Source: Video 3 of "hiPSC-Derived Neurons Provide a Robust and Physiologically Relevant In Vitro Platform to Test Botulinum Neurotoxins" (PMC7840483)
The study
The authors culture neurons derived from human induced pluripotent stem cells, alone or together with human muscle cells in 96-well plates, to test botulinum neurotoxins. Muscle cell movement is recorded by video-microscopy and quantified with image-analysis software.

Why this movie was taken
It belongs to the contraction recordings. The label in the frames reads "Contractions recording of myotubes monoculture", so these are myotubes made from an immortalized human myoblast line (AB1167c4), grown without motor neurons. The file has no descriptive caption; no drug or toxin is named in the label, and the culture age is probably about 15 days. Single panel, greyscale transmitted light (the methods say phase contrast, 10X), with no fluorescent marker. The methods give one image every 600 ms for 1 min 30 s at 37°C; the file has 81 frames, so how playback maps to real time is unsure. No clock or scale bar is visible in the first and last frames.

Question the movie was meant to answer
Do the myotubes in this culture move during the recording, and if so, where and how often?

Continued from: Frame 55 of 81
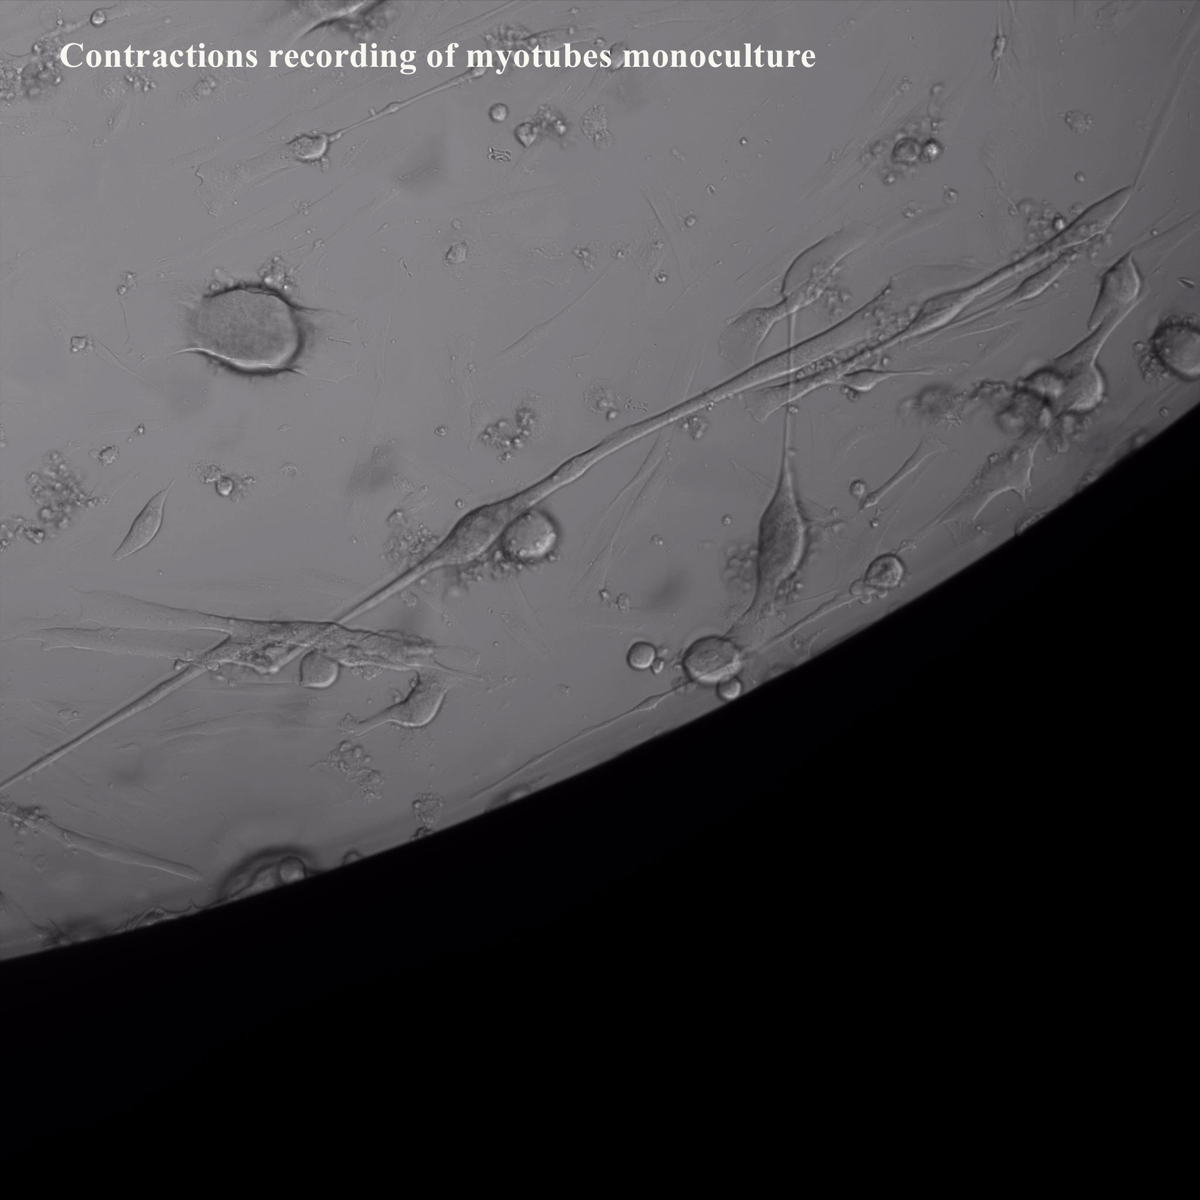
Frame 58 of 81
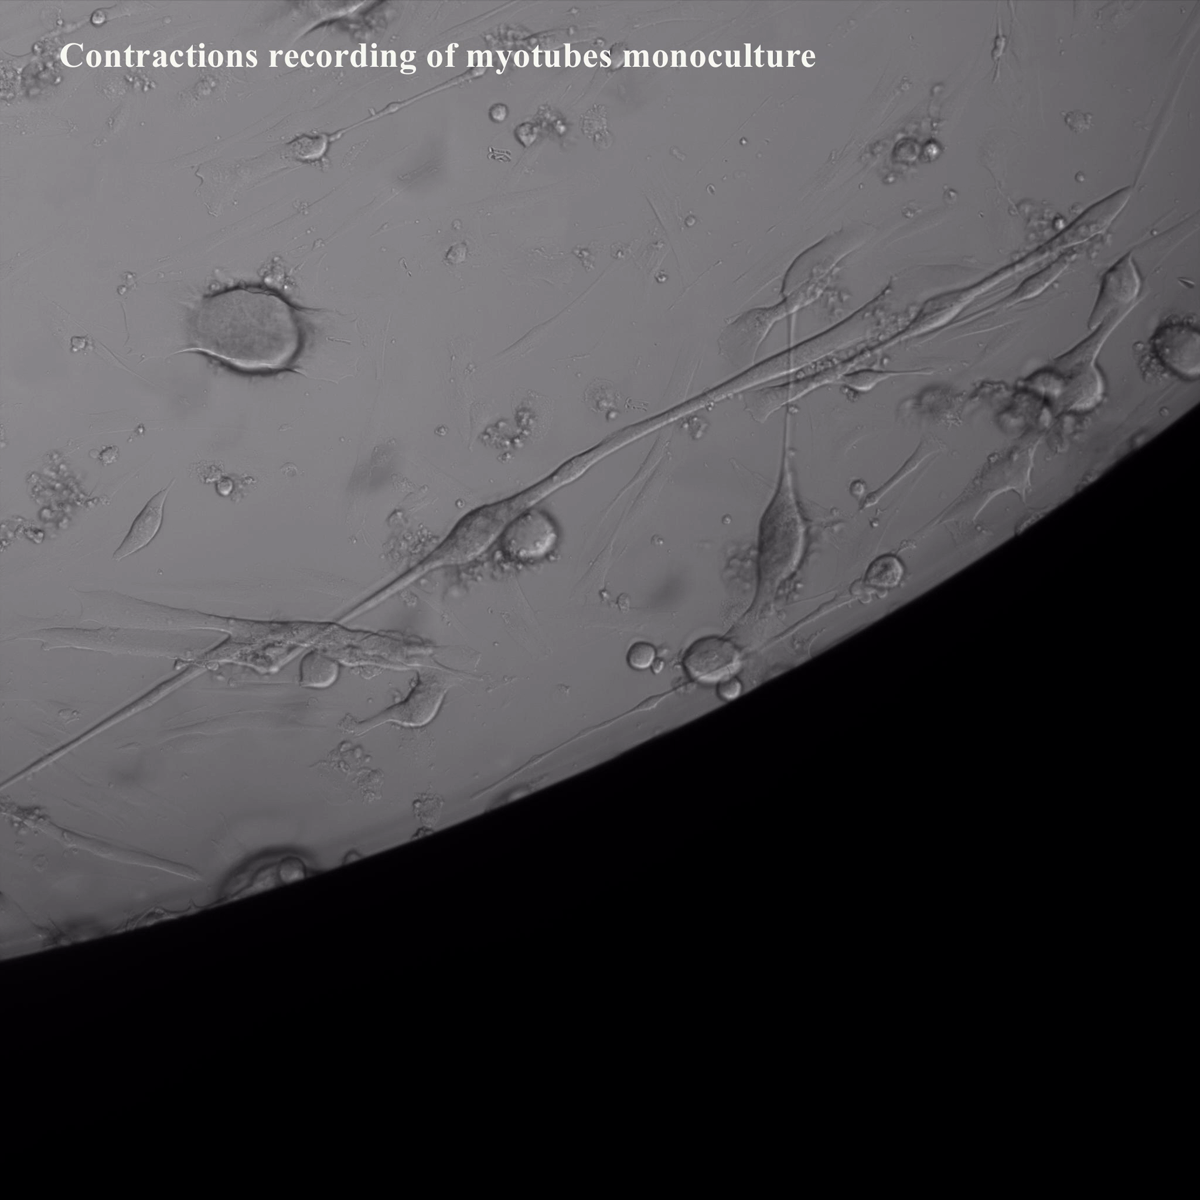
The myotubes stay at rest through these three further images, with no shortening in any cell. Between its swelling and the flat, overlapping cells, the long myotube keeps a straight, evenly tapered segment and crosses those cells' edges at the same points. The rounded cell lodged beneath them and the small spindle-shaped cell nearby also stay in place.

In denervated muscle, fibres often fibrillate: an unstable membrane fires repeatedly without a nerve, sometimes several times per second. Sampling at about 0.6 seconds could not follow such a rhythm, but it would catch the cell at different phases, so the myotube should jitter from image to image. It does not, so fibrillation strong enough to move this cell is unlikely here, although weak activity held isometric by the end attachments could escape notice.

The nerve-free baseline is now quiet at the sampled moments for about 34 seconds, if each frame is one 600 ms image.

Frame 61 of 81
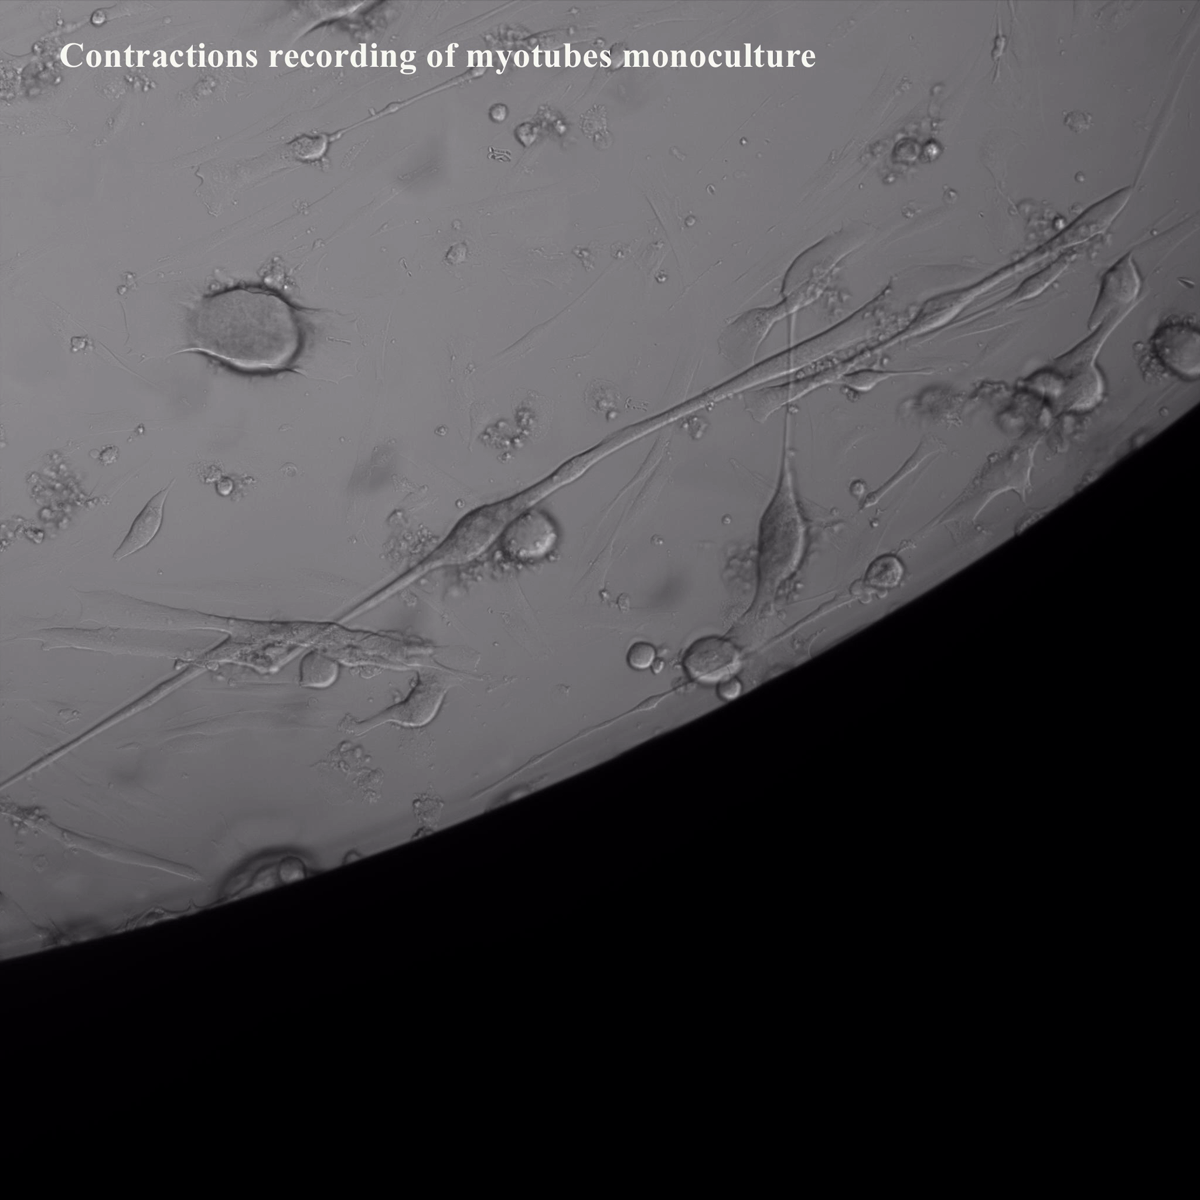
The myotubes stay at rest through these three further images, with no shortening or tug on a neighbour. The long myotube keeps its line and swelling, and farther from the wall the large rounded body holds its tapered edge strands while the small-bodied cell above it keeps both its thin process and its scalloped lamella.

Lack of a nerve need not mean lack of receptors. In other aneural cultures, myotubes insert acetylcholine receptors into their membrane, often in clusters, yet these stay closed without transmitter. If the cells here do the same, they probably sit quiet because nothing opens those channels, and added acetylcholine could show whether the steps from depolarisation to sarcomere shortening work. Receptors are not visible in transmitted light, so poor excitability or immature sarcomeres remain possible.

The nerve-free baseline is now quiet at the sampled moments for about 36 seconds, if each frame is one 600 ms image.

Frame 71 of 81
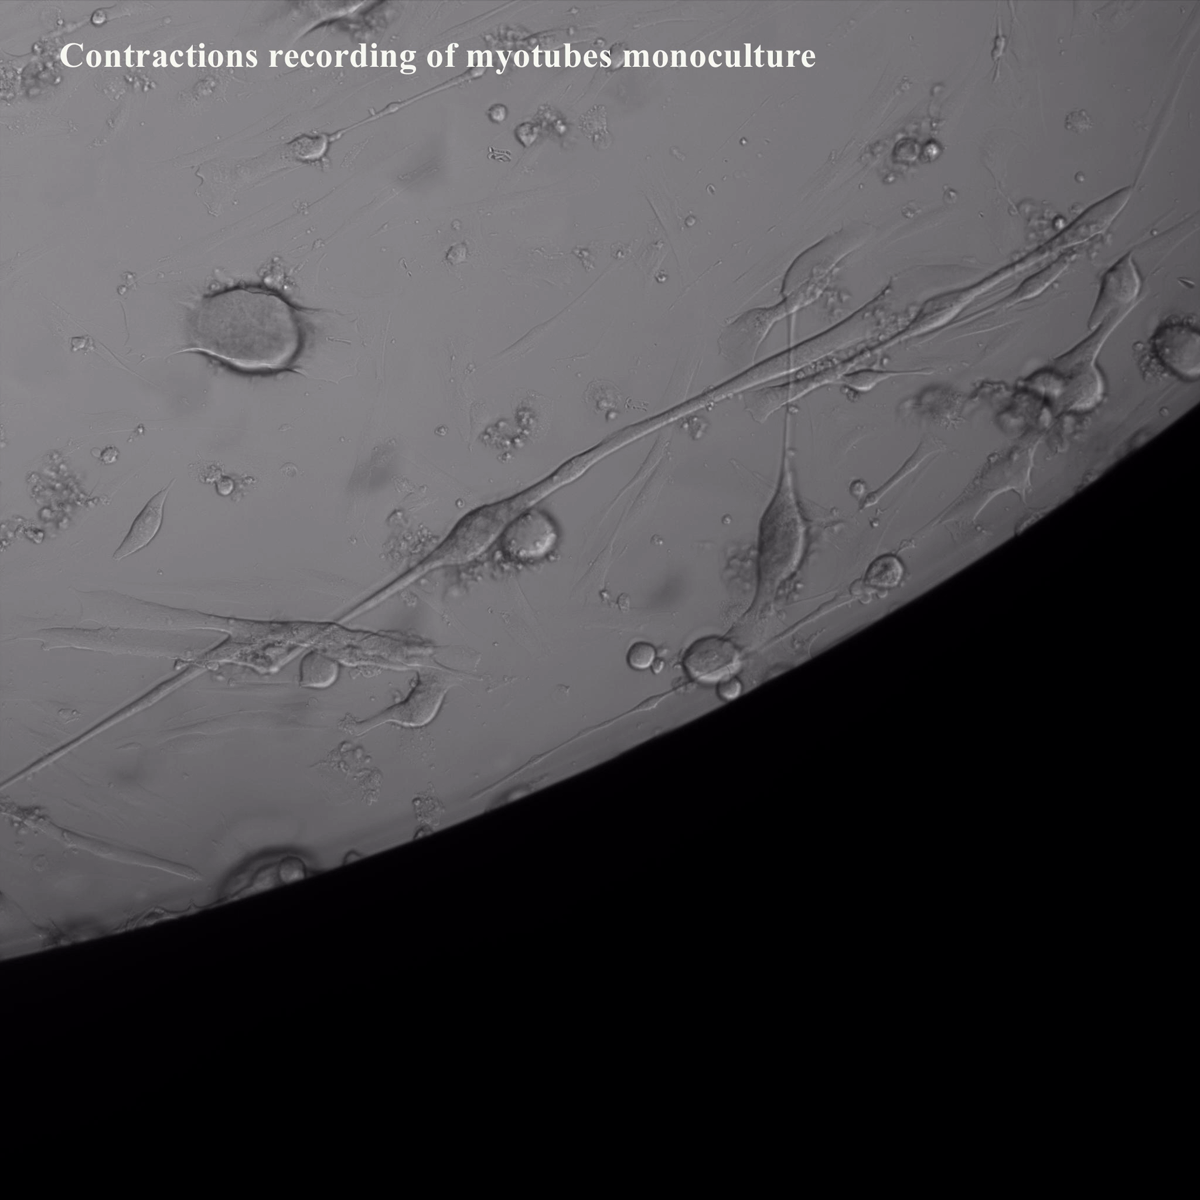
The myotubes stay at rest through this ten-frame stretch, with no shortening in the long myotube and no drag on the flat, overlapping cells it crosses. The small spindle-shaped cell and the edge strands of the large rounded body also hold still.

The damaged-looking material remains mixed. The cluster beside the myotube's swelling and the bulges at the base of the rounded wall cell have stayed almost unchanged for roughly 42 seconds, if each frame is one 600 ms image, which favours settled remnants. The two lobed bodies by the wall have never settled: here one smooths some bulges and raises another at its lower margin, and the body at the wall below it enlarges again. In other cells, apoptotic blebbing needs strong actin-myosin contraction set off when caspases cleave the kinase ROCK1 (PMC8087448). If these cells are dying in that way, the motion is a late use of the cortex and says nothing about nerve-like activation of muscle; no death marker is present to confirm it.

For contraction, the nerve-free baseline is still quiet at every sampled moment. Spontaneous twitching every few seconds now looks very unlikely in these few myotubes, but rare twitches and the cause of the silence stay unresolved.

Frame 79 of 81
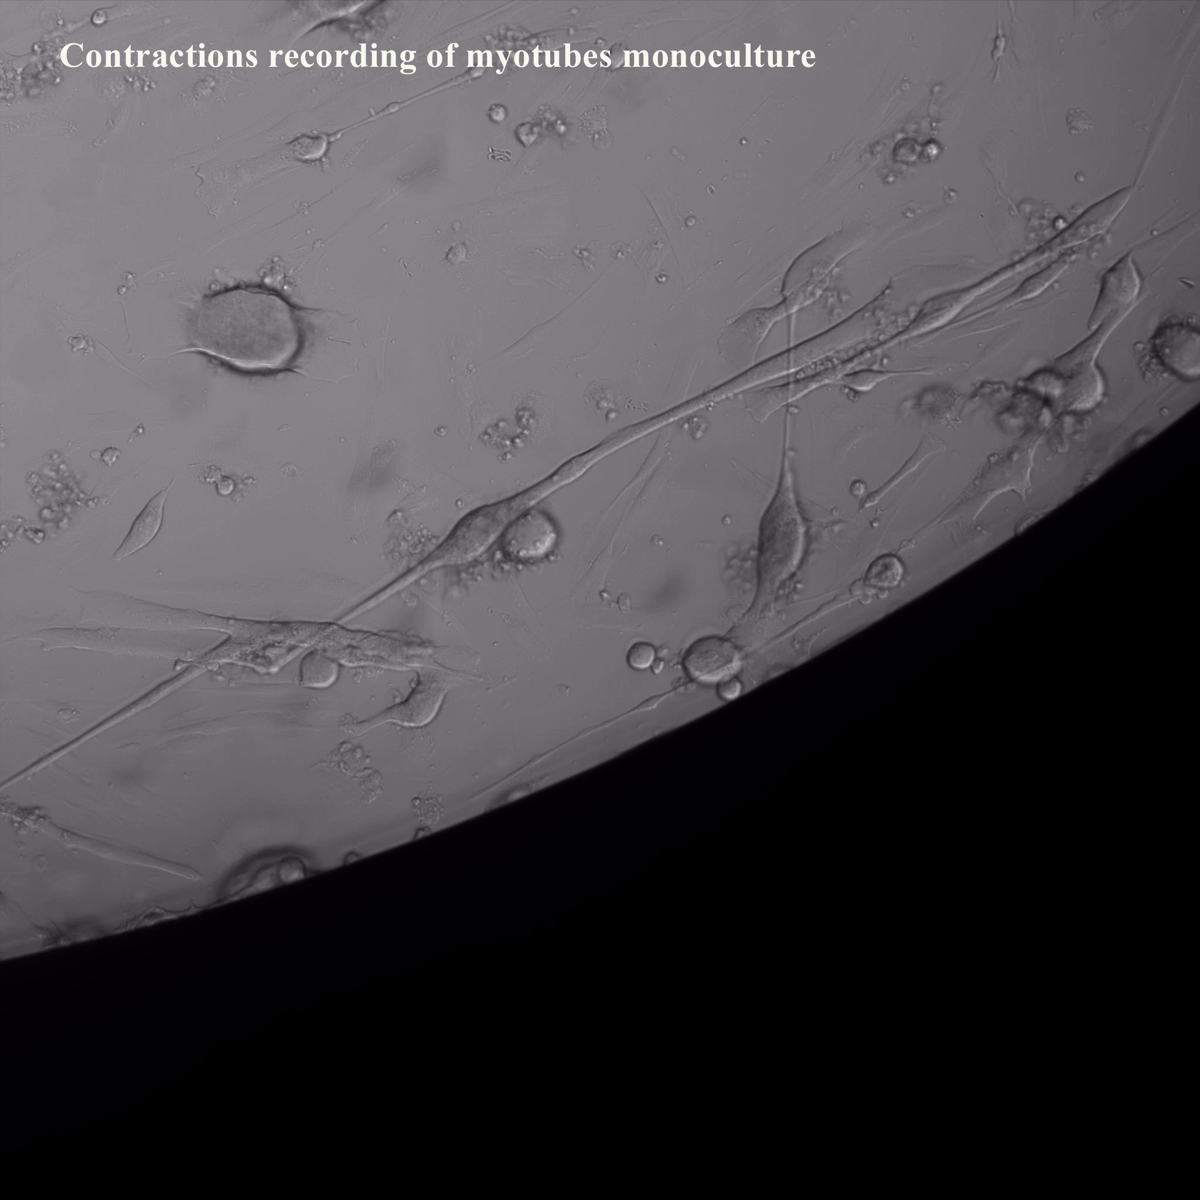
The myotubes stay at rest through these eight further frames, with no shortening in the long myotube or its bundled neighbours. Farther from the wall, the large rounded body keeps its outline and edge strands, and the small spindle-shaped cell holds its tapered ends. The blebbing goes on without them: the lobed body by the wall raises a fresh rounded bulge on its upper flank, and one lobe of the fringe under the flat cells becomes more separate and pendulous.

Near the end of the movie, the nerve-free baseline has been quiet at every sampled moment for about 47 seconds if each frame is one 600 ms image, or longer if the file condenses the full 90-second recording. These few myotubes therefore show no visible self-generated contraction, which suits a baseline for nerve-driven movement. A movement score taken over the whole field would still pick up the blebbing, so such a score should not be read as contraction.

The silence has a limit as a control. In other cultures, motor neurons also help myotubes mature, so movement in a co-culture could reflect more capable muscle as well as transmitter release. Acute loss of that movement with botulinum toxin would point more directly to the synapse.

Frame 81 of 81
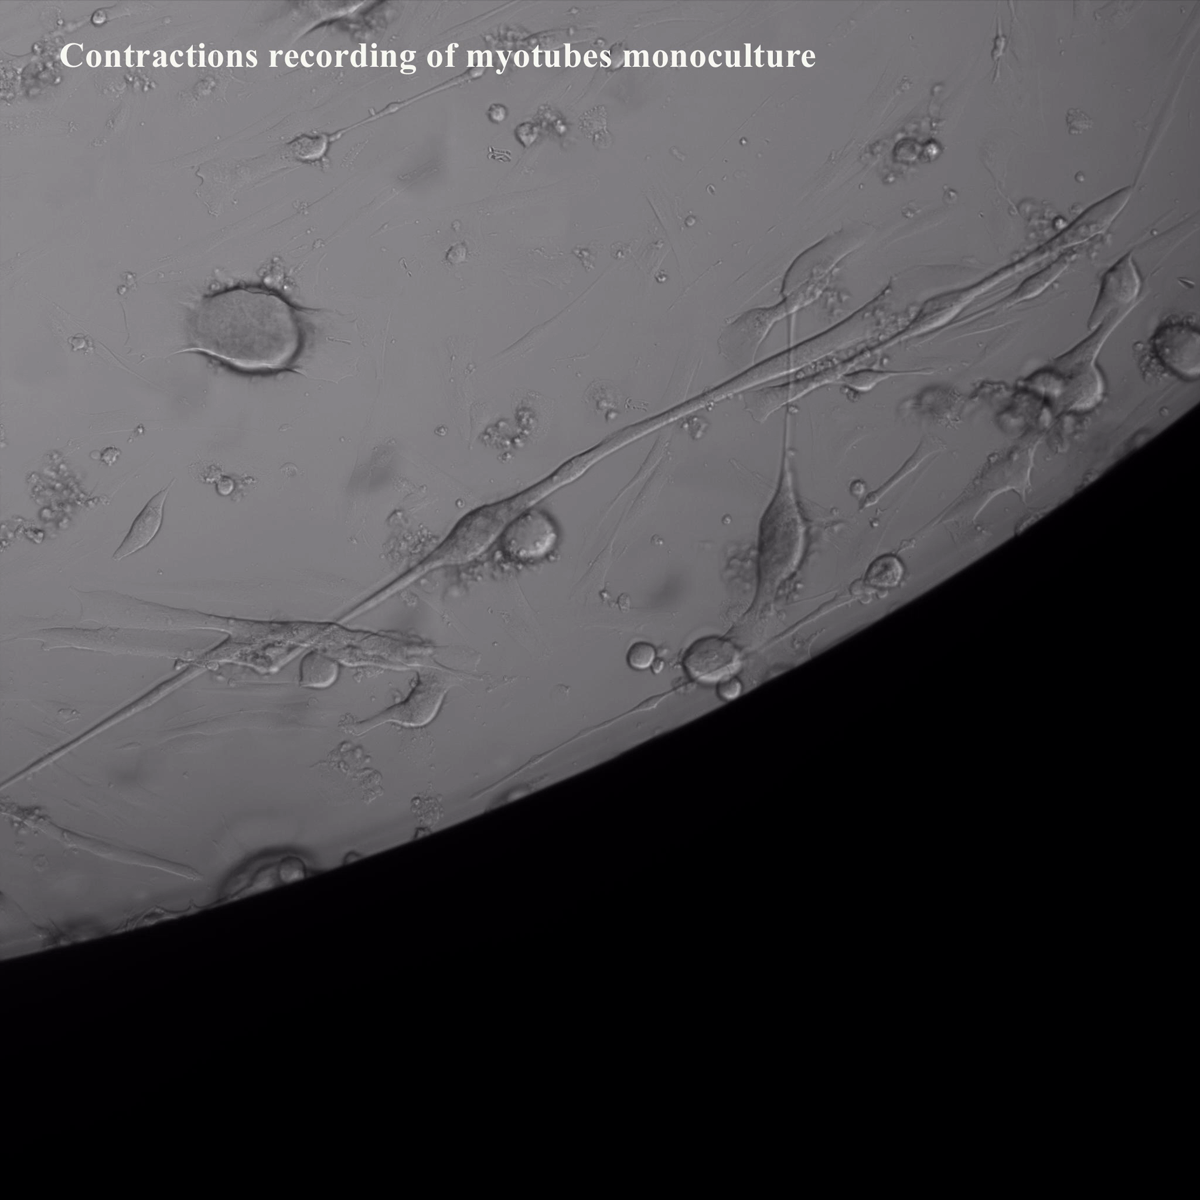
The myotubes end the recording at rest: the long myotube, its bundled neighbours and the spindle-shaped cell show no shortening in these last two images, and the large rounded body keeps its edge strands.

The answer for this field is therefore no visible muscle contraction across 81 images, about 48 seconds if each frame is one 600 ms image. Without a nerve, these few myotubes produced no sustained, frequent or displacing contraction that was caught. Probably no signal raised calcium enough to engage the sarcomeres, whether because transmitter was absent, the membranes were poorly excitable or the contractile machinery was immature; this movie cannot rank those causes. Twitches that were rare, brief or too weak to move an anchored cell also remain possible.

The field is not motionless, though. The lobed bodies near the wall and the fringe under the flat cells have blebbed throughout, probably as dying or stressed cells whose cortical actin-myosin still works. Their movement is local, slow and irregular, and it tugs on no myotube. The stillness of the muscle comes from one sparse field whose cells partly look damaged, so healthier, denser myotubes and a response to acetylcholine or electrical stimulation would make this baseline more convincing.

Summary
Human myotubes form when myoblasts fuse, build actin-myosin sarcomeres and anchor to the substrate. A motor neuron normally triggers contraction by releasing acetylcholine, which depolarises the membrane so that calcium released from internal stores engages the sarcomeres. Here no nerve is present, so any twitch would have to arise within the muscle cells; human myotubes cultured without neurons typically do not contract spontaneously (PMC7909653).

No twitch is visible. From frame 1 to 81 (about 48 seconds at 600 ms per image, or about 90 seconds if the file condenses the whole recording), the long myotube keeps its line, swelling and crossing points. The slender cells bundled beside it and the spindle-shaped cell near the wall are not pulled. The large rounded body, probably a retracted myotube, keeps its tapered attachments.

The movement in this field comes mainly from a few small cells instead. Two lobed granular bodies between the curved cell and the well wall, a dark body against the wall below one of them, and a fringe under the flat, overlapping cells grow and withdraw surface bulges throughout. This is probably blebbing, driven by fluid pressure and the non-muscle actin-myosin cortex.

In the myotubes, calcium therefore probably stayed too low to drive visible shortening, because of missing transmitter, poor excitability or both. Immature sarcomeres would look the same, since voltage and calcium were not measured.

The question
No myotube visibly contracts anywhere in this field, so the observed twitch count is zero. The long myotube never jumps by more than about a tenth of a pixel between images. In the same paper's untreated nerve-muscle recordings, the same measurement catches tugs of about 1 to 3 pixels, some confined to one image and others lasting several, so twitches of that kind would have been detected here if sampled. The only clear movement is blebbing, which is continuous rather than a countable twitch and pulls on no myotube.

The movie answers clearly for lasting, frequent or displacing contractions in these few cells. It answers only partly for the culture: the field is sparse, some cells look damaged, and twitches that were rare, shorter than the image interval or held isometric by attachments could be missed. It does not show why the cells are still.

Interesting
Blebbing beside silent myotubes suggests that actin-myosin works in this well while the sarcomeres stay unused. On one lobed body, between frames 25 and 32, a bulge grows from a speck to a full dome in about 4 seconds, and another then spreads into a flap by frame 38. I am fairly confident that these are blebs and less sure that the cells are apoptotic, where ROCK1 cleavage drives blebbing in other cells (PMC8087448). Annexin V with a caspase reporter, and a ROCK inhibitor, would test it. A whole-field movement score would count this motion, so contraction is better measured on the myotubes alone.

The spindle-shaped cell near the wall sends a fine, beaded process across the long myotube to a flat cell. It looks somewhat neuron-like, but in a monoculture it is more likely a myogenic cell with a thin extension. I am unsure of its identity; staining for desmin and βIII-tubulin would settle it, and an adhesion marker such as M-cadherin could show whether it joins the myotube.

The large rounded body with tapered edge strands could be a myotube that contracted strongly or lost adhesion before recording. If so, past contraction may have removed the most active cells from view. I have low confidence in this; time-lapse over days, with nuclear and viability dyes and a myosin inhibitor, would test it.

The long myotube is straight and thin with one main swelling, probably clustered nuclei in a cell under tension. I am fairly confident of the tension and less so of the nuclei. Laser cutting should make it recoil, and DNA and α-actinin staining would show nuclei and sarcomere maturity.

